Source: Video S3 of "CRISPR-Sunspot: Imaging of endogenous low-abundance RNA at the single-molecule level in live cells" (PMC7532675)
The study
The authors build a system for labelling messenger RNA in cells. A guide RNA and a short DNA oligonucleotide (PAMmer) direct an inactive Cas9 (dCas9) to an RNA. The dCas9 carries 24 copies of a peptide tag (SunTag), each able to bind an antibody fragment fused to the green fluorescent protein sfGFP. The dCas9 and sfGFP proteins carry nuclear localization signals and are expressed from a doxycycline-inducible promoter.

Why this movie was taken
It is the control for a companion movie of HBG1 mRNA. Live human U2OS cells received a non-targeting guide RNA and control PAMmer; whether these cells are the HBG1-activated clone is not stated. One panel, greyscale; the signal should be the sfGFP fusion protein. Spinning-disk confocal, 60x oil objective, 37 °C. Printed clock runs from 0 to 100 s over 92 frames, about 1.1 s apart on average. Scale bar 20 µm.

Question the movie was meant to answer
Without a targeting guide, where is the fluorescent signal in the cell, what form does it take, and does it change over time?

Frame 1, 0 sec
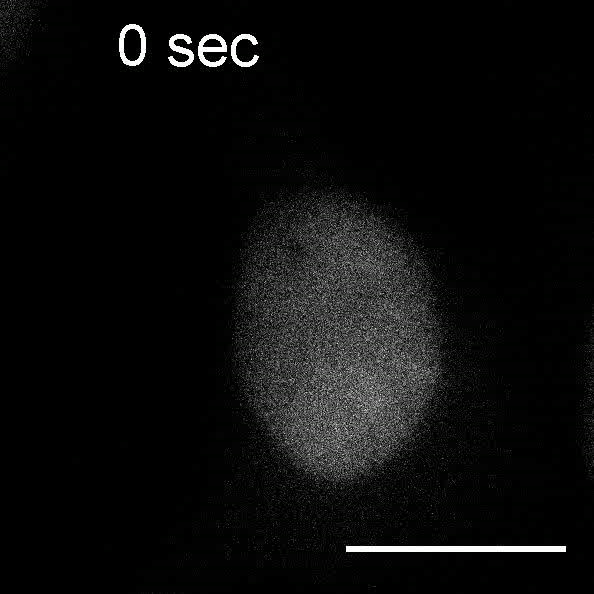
This U2OS cell holds its sfGFP-tagged antibody fragment almost entirely in the nucleus, where the signal fills an oval about 19 by 26 µm and only a faint haze surrounds it. That is what the nuclear localization signals should do: importins carry the fusion protein, and the dCas9-SunTag it can bind, through the nuclear pores faster than they leak back. Each dCas9 can gather up to 24 sfGFPs, but unbound fragment glows just as well, so the signal alone cannot separate free sfGFP from sfGFP riding on dCas9.

In the targeted system, guide RNA and PAMmer would hold dCas9 on a transcript, concentrating many sfGFPs into a spot that could travel with the mRNA. Here the guide matches no intended target, so the movie tests whether the components make spots, or leave the nucleus, by themselves.

At the start, the nuclear pool is diffuse and grainy, with no distinct punctum in nucleus or cytoplasm. The grain is mostly camera noise at low signal, which could hide single dim complexes. One end of the nucleus is somewhat brighter, perhaps because it is thicker or better in focus there, and no nucleolus stands out clearly as a dark void. Parts of two neighbours glow dimly at the field's edges.

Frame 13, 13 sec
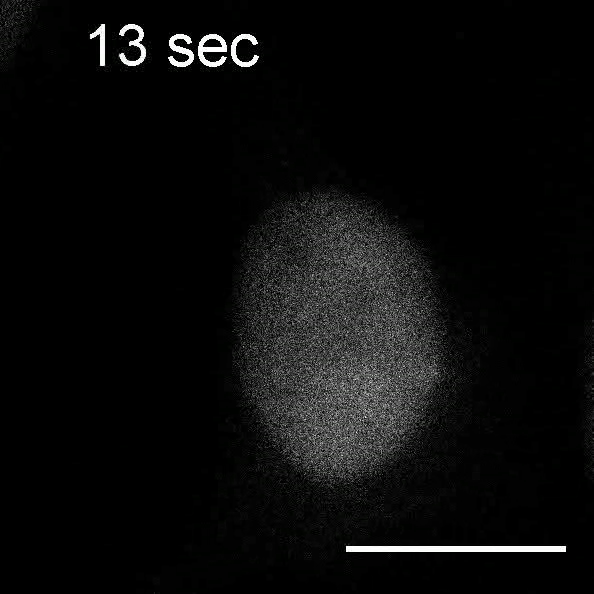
The nucleus keeps its sfGFP pool in the same place and mostly diffuse over these 13 s, and the surrounding cytoplasm gains no signal. That fits import and leakage in balance, though this interval is too short to exclude slow export, and rapidly moving single complexes could still be lost in the noise. Nucleus and haze both dim slightly, the nucleus by about 2%, which points to bleaching rather than transfer between them.

The brighter end of the nucleus remains brighter throughout. Freely diffusing proteins of this size typically spread across a nucleus within seconds to tens of seconds, so a lasting difference is more easily explained by a thicker or better-focused region, or by protein held on slow-moving structures, than by a passing local excess. A small, faint brightening also stays at the nuclear margin beside this end, at a slight corner in the outline. It is not a compact, moving spot, so local nuclear shape is the simplest guess.

A small, faintly dim patch near the opposite end recurs in the same place. It may be a nucleolus or dense chromatin partly excluding the fusion protein, but the contrast is too weak to decide.

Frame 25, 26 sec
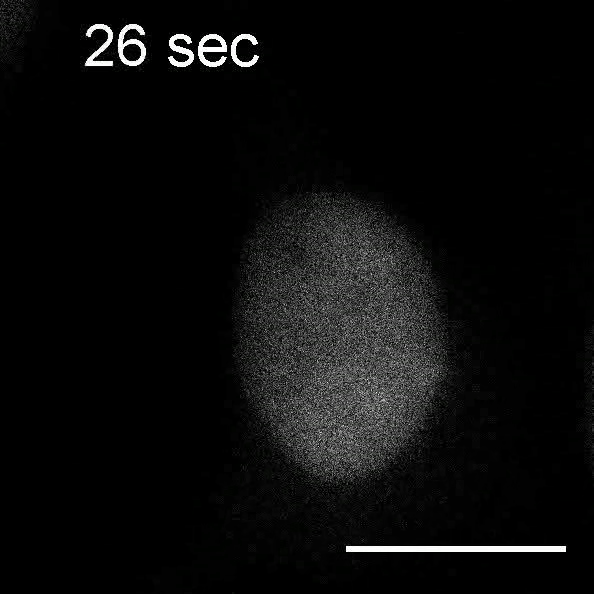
The nucleus still holds its sfGFP pool mostly diffuse at 26 s, and the cytoplasmic haze does not grow. The nuclear signal is about 2% dimmer than at 13 s, a small but steady decline rather than flicker. Bleaching is likelier than export, since the haze falls too instead of gaining what the nucleus loses.

The small dim patch is now better supported as a real structure. It keeps its place in the nucleus through this interval at roughly a fifth below its surroundings. Noise would not keep returning to one place, so it is probably a compartment that partly excludes the fusion protein, such as a small nucleolus or dense chromatin. A broader, fainter dim area near the nuclear centre also shows at about 19 to 25 s. Without a nucleolar or DNA marker, neither can be named. In other cells, dCas9-GFP often accumulates in nucleoli (PMC10831063); no such bright accumulation shows here.

The faint brightening at the margin beside the brighter end also stays put. The nucleus itself has shifted by only about 0.2 µm, so a slow or anchored bright spot should have been easy to follow.

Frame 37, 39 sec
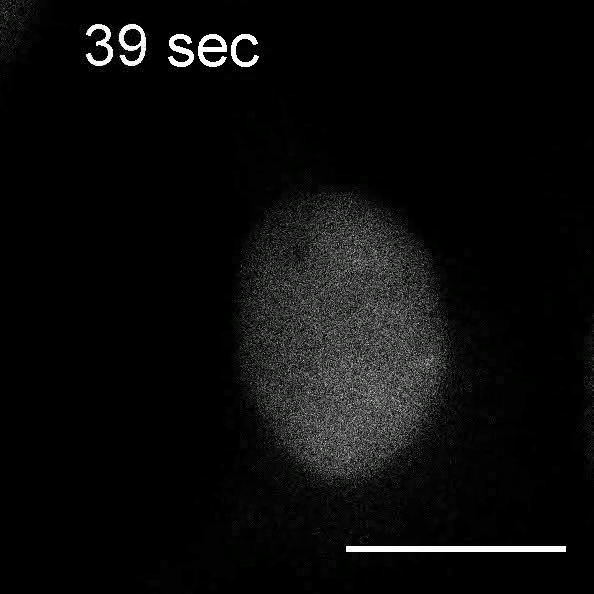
The nucleus still retains its sfGFP pool, mostly diffuse and with no growth of the cytoplasmic haze, but the small bright patch just inside its margin now stands out more. It lies on the side flanking the brighter end, at the site that has been faintly bright since the first seconds, and is clearest at 35 to 39 s.

The patch stays within about 1 µm of its starting place, far slower than free diffusion, which suggests local retention or a fold or thicker part of the nucleus. It also lies in line with the edge where the brighter end begins, as if both belonged to one step in nuclear thickness; this too is a guess. A small SunTag–sfGFP cluster, a nuclear body or nonspecific dCas9 binding could each produce the patch; nothing here shows that it contains RNA. Its contrast is weak, and it does not cross into the cytoplasm.

The dim patch also remains in place within the nucleus, supporting a stable compartment.

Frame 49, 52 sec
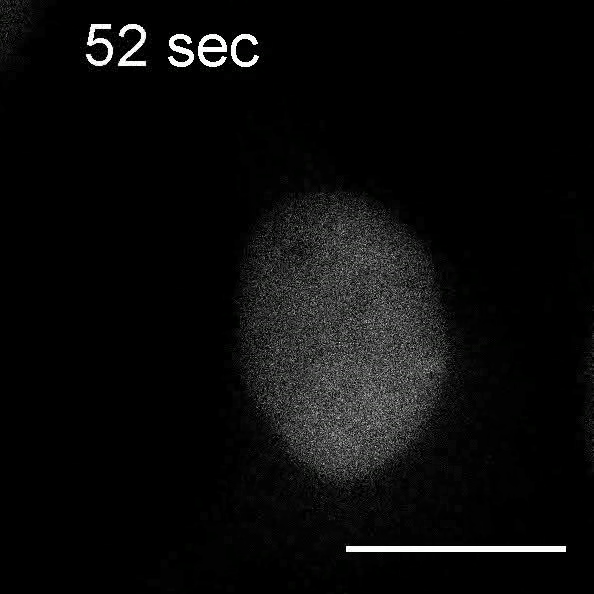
The nucleus still holds its sfGFP pool in the same form, about 2% dimmer than at 39 s and with the cytoplasmic haze essentially unchanged. Over half the recording has now passed without visible export, so import and retention continue to balance leakage.

The bright patch just inside the nuclear margin stays at the same site throughout, though it is faint by 52 s, a fading no larger than its frame-to-frame flicker. From about 41 to 50 s it looks more like a short streak running inward from the margin, some 2 to 3 µm long and 1 µm wide, than a round dot. A single labelled mRNA would be expected to look like a diffraction-limited spot, so this shape weakens the case for a compact SunTag–sfGFP cluster. It is probably a ridge or thicker strip of nucleus, though fusion protein held on an elongated structure remains possible.

The dim patch also keeps its place within the nucleus, with varying clarity. The nucleus as a whole is creeping sideways, about 0.5 µm since the start, and has turned by no more than a degree or two.

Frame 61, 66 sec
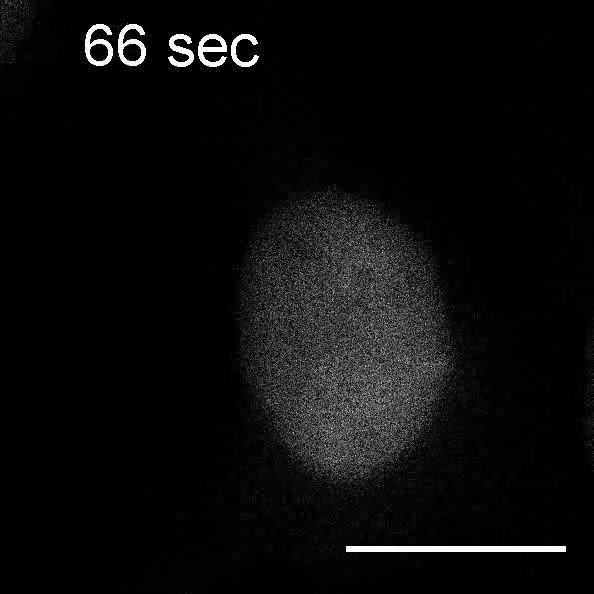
The nucleus keeps its sfGFP pool diffuse for another 14 s while continuing its slow sideways creep. The cytoplasmic haze does not strengthen and no new spot appears, so nothing here suggests that the non-targeted components are being carried out of the nucleus.

The faint bright streak just inside the nuclear margin is still at its site and is visible again at 66 s, so its weakness at 52 s was flicker rather than dispersal or bleaching of a cluster. A local brightening has now marked this site since the first seconds, and it meets the margin where the nuclear outline looks slightly angular. Its elongated shape and this angle fit a small fold or ridge of the nucleus better than a compact RNA–protein particle. Its immobility alone would not decide the matter, because an anchored particle or a fixed structure binding the fusion protein would also stay put.

The dim patch persists in place, though it looks less distinct at 66 s than at its clearest. Nothing shows that the compartment has filled or dispersed.

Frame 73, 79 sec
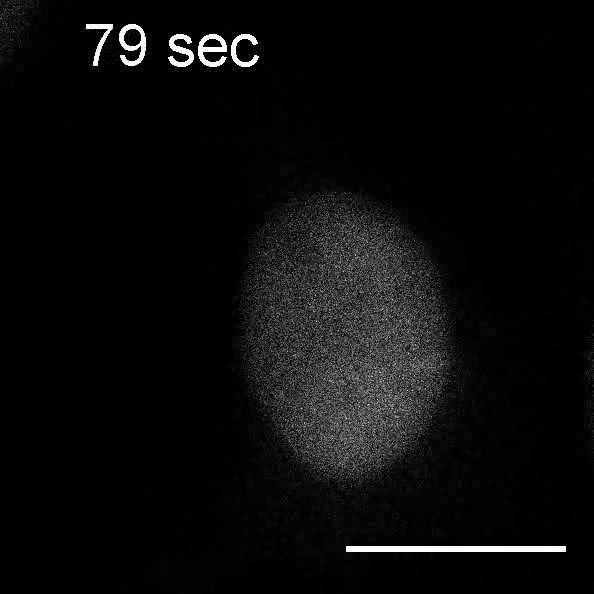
The nucleus again keeps its sfGFP pool diffuse, with no stronger haze in the cytoplasm and no new spot on either side of the nuclear envelope. Nearly 80 s without visible export fits a balance of import and leakage, although an exchange of molecules in equal numbers both ways would look the same. The slow, steady dimming continues, again without a cytoplasmic gain.

The dim patch is at its clearest at 70 to 72 s, about a third below its surroundings, then is briefly lost at 77 to 79 s. Slight movement out of focus or noise could hide so small a region; the frames cannot show whether fusion protein entered it.

The bright streak also persists beside the nuclear margin, looking most line-like around 74 to 77 s and blurrier at 79 s. A brightening has held this site since the beginning, and its elongated form still fits a fold or ridge better than a compact RNA–protein particle, but a tethered structure that binds the fusion protein is not excluded.

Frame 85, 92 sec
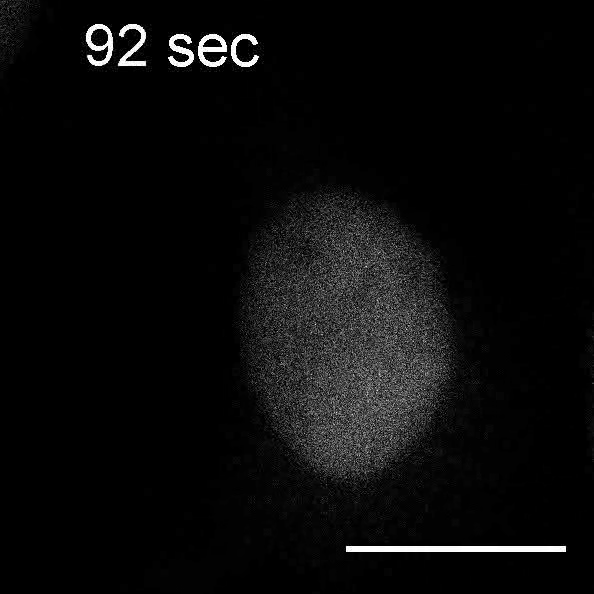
The nucleus still retains its sfGFP pool at 92 s, diffuse and with no stronger cytoplasmic haze and no compact, travelling spot. Its signal is between 2 and 3% dimmer than at 79 s, in line with the steady decline so far; with no cytoplasmic gain, bleaching explains it better than export.

The dim patch, lost around 79 s, is clear again at 88 to 92 s. It has moved along with the nucleus, which has now shifted by nearly 1 µm since the start, so it belongs to the nucleus rather than to the camera or the illumination. A stable compartment that partly excludes the fusion protein remains the best reading. The streak beside the margin is visible through about 85 s, then blurs into the surrounding nucleoplasm by 92 s, returning to about the weak contrast it had in the first half-minute. A fold tilting or leaving focus would do this; so would some release of retained protein, and the frames cannot separate them.

In this cell, then, the components show no sign of forming mobile particles or leaving the nucleus on their own. That does not exclude dim single complexes, or movement slower than this recording, and it cannot show how much of the sfGFP is bound to dCas9.

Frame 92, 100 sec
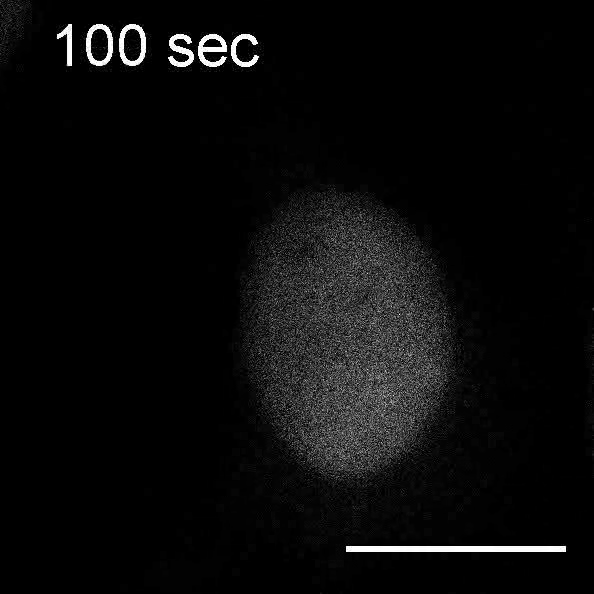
The nucleus ends the recording with its sfGFP pool still diffuse, no stronger cytoplasmic haze and no compact, travelling spot at 100 s, but about 14% dimmer than at the start and shifted by nearly 1 µm. The haze has faded as well, so bleaching explains the loss better than export. The dim patch recurs at its site within the nucleus, clearly at 93 s and again at 99 to 100 s, so a stable compartment that partly excludes the fusion protein remains the best reading. The fainter dim area near the nuclear centre is visible too at 100 s; it has recurred there through most of the recording, which makes it more than a chance fluctuation, though its identity is open. The area beside the margin is still slightly brighter, though no distinct streak stands out.

Over 100 s, then, the nuclear localization signals appear sufficient to explain where the signal sits, and the non-targeted components show no visible assembly into mobile particles. If the companion cells differ under matched expression and imaging, the targeting guide and PAMmer become the likelier cause. This one cell cannot show how often nonspecific spots arise, or whether dim single complexes are present.

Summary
The doxycycline-induced components carry nuclear localization signals, so importins should bring sfGFP-tagged antibody fragment and dCas9-SunTag into the nucleus faster than they leak out. With no intended target for the guide, nothing should gather dCas9 on a chosen mRNA. This U2OS cell matches that: from 0 to 100 s its signal fills the nucleus diffusely, with only a faint cytoplasmic haze that never strengthens. No compact, travelling spot appears.

Small regional differences last. One nuclear end stays brighter. A dim patch near the opposite end recurs from the first seconds to 100 s, and a fainter dim area near the centre recurs through most of the recording. A faint brightening marks one site at the margin from the start and is clearest, as a short streak, from about 35 to 85 s. The nucleus creeps sideways by about 0.9 µm and dims steadily, by about 14% in all. The haze dims too, which fits bleaching better than export.

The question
Without a targeting guide, the signal is almost entirely nuclear and diffuse, and its distribution does not visibly change over 100 s apart from the small shift and steady dimming. The frames at 0, 26, 52, 79 and 100 s all show this, with no distinct particle in nucleus or cytoplasm and no growing haze. The companion HBG1 cell looks different from its first frame, with dozens of compact spots, mostly in the cytoplasm around a weaker nuclear signal. Most spots of that displayed brightness would stand out above the noise here, so their absence is real for this cell.

The movie answers clearly for this cell's bulk pool, but only partly for the system. Noise could hide dim or fast single complexes, and free sfGFP cannot be told from sfGFP on dCas9. One cell in one focal plane cannot show how often nonspecific spots form, and attributing the companion's spots to targeting requires matched cells, expression and display settings.

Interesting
First, the dim patch partly excludes the fusion protein and moves with the nucleus, so it is probably a small nucleolus or dense chromatin. I am fairly sure the structure is real, but not of its identity. The central dim area is also probably real, though whether it moves with the nucleus is unclear. In other cells, dCas9-GFP often accumulates in nucleoli (PMC10831063); if the dim regions are nucleoli, this pool behaves differently, perhaps because much of it is free antibody fragment. Fibrillarin and DNA markers would test this.

Second, the streak inside the margin may be a nuclear fold or locally retained fusion protein. I favour a fold, with low confidence, because it is elongated, meets an angle in the outline and lies in line with the edge of the brighter end. Its immobility is weak evidence: most of the brightest, longest-followed companion spots also stay within about 0.4 µm. Z-stacks with a lamin marker, plus cells expressing the sfGFP fragment without dCas9-SunTag, would separate these.

Third, the nucleus shifts by about 0.9 µm over 100 s, while one neighbour's visible edge does not follow. Stage drift is therefore unlikely, and nuclear movement or cell migration likelier. A plasma-membrane marker would distinguish those two. It matters because the shift exceeds the displacement of most followed companion spots, so nuclear movement should be subtracted before slow particle motion is interpreted as RNA transport.

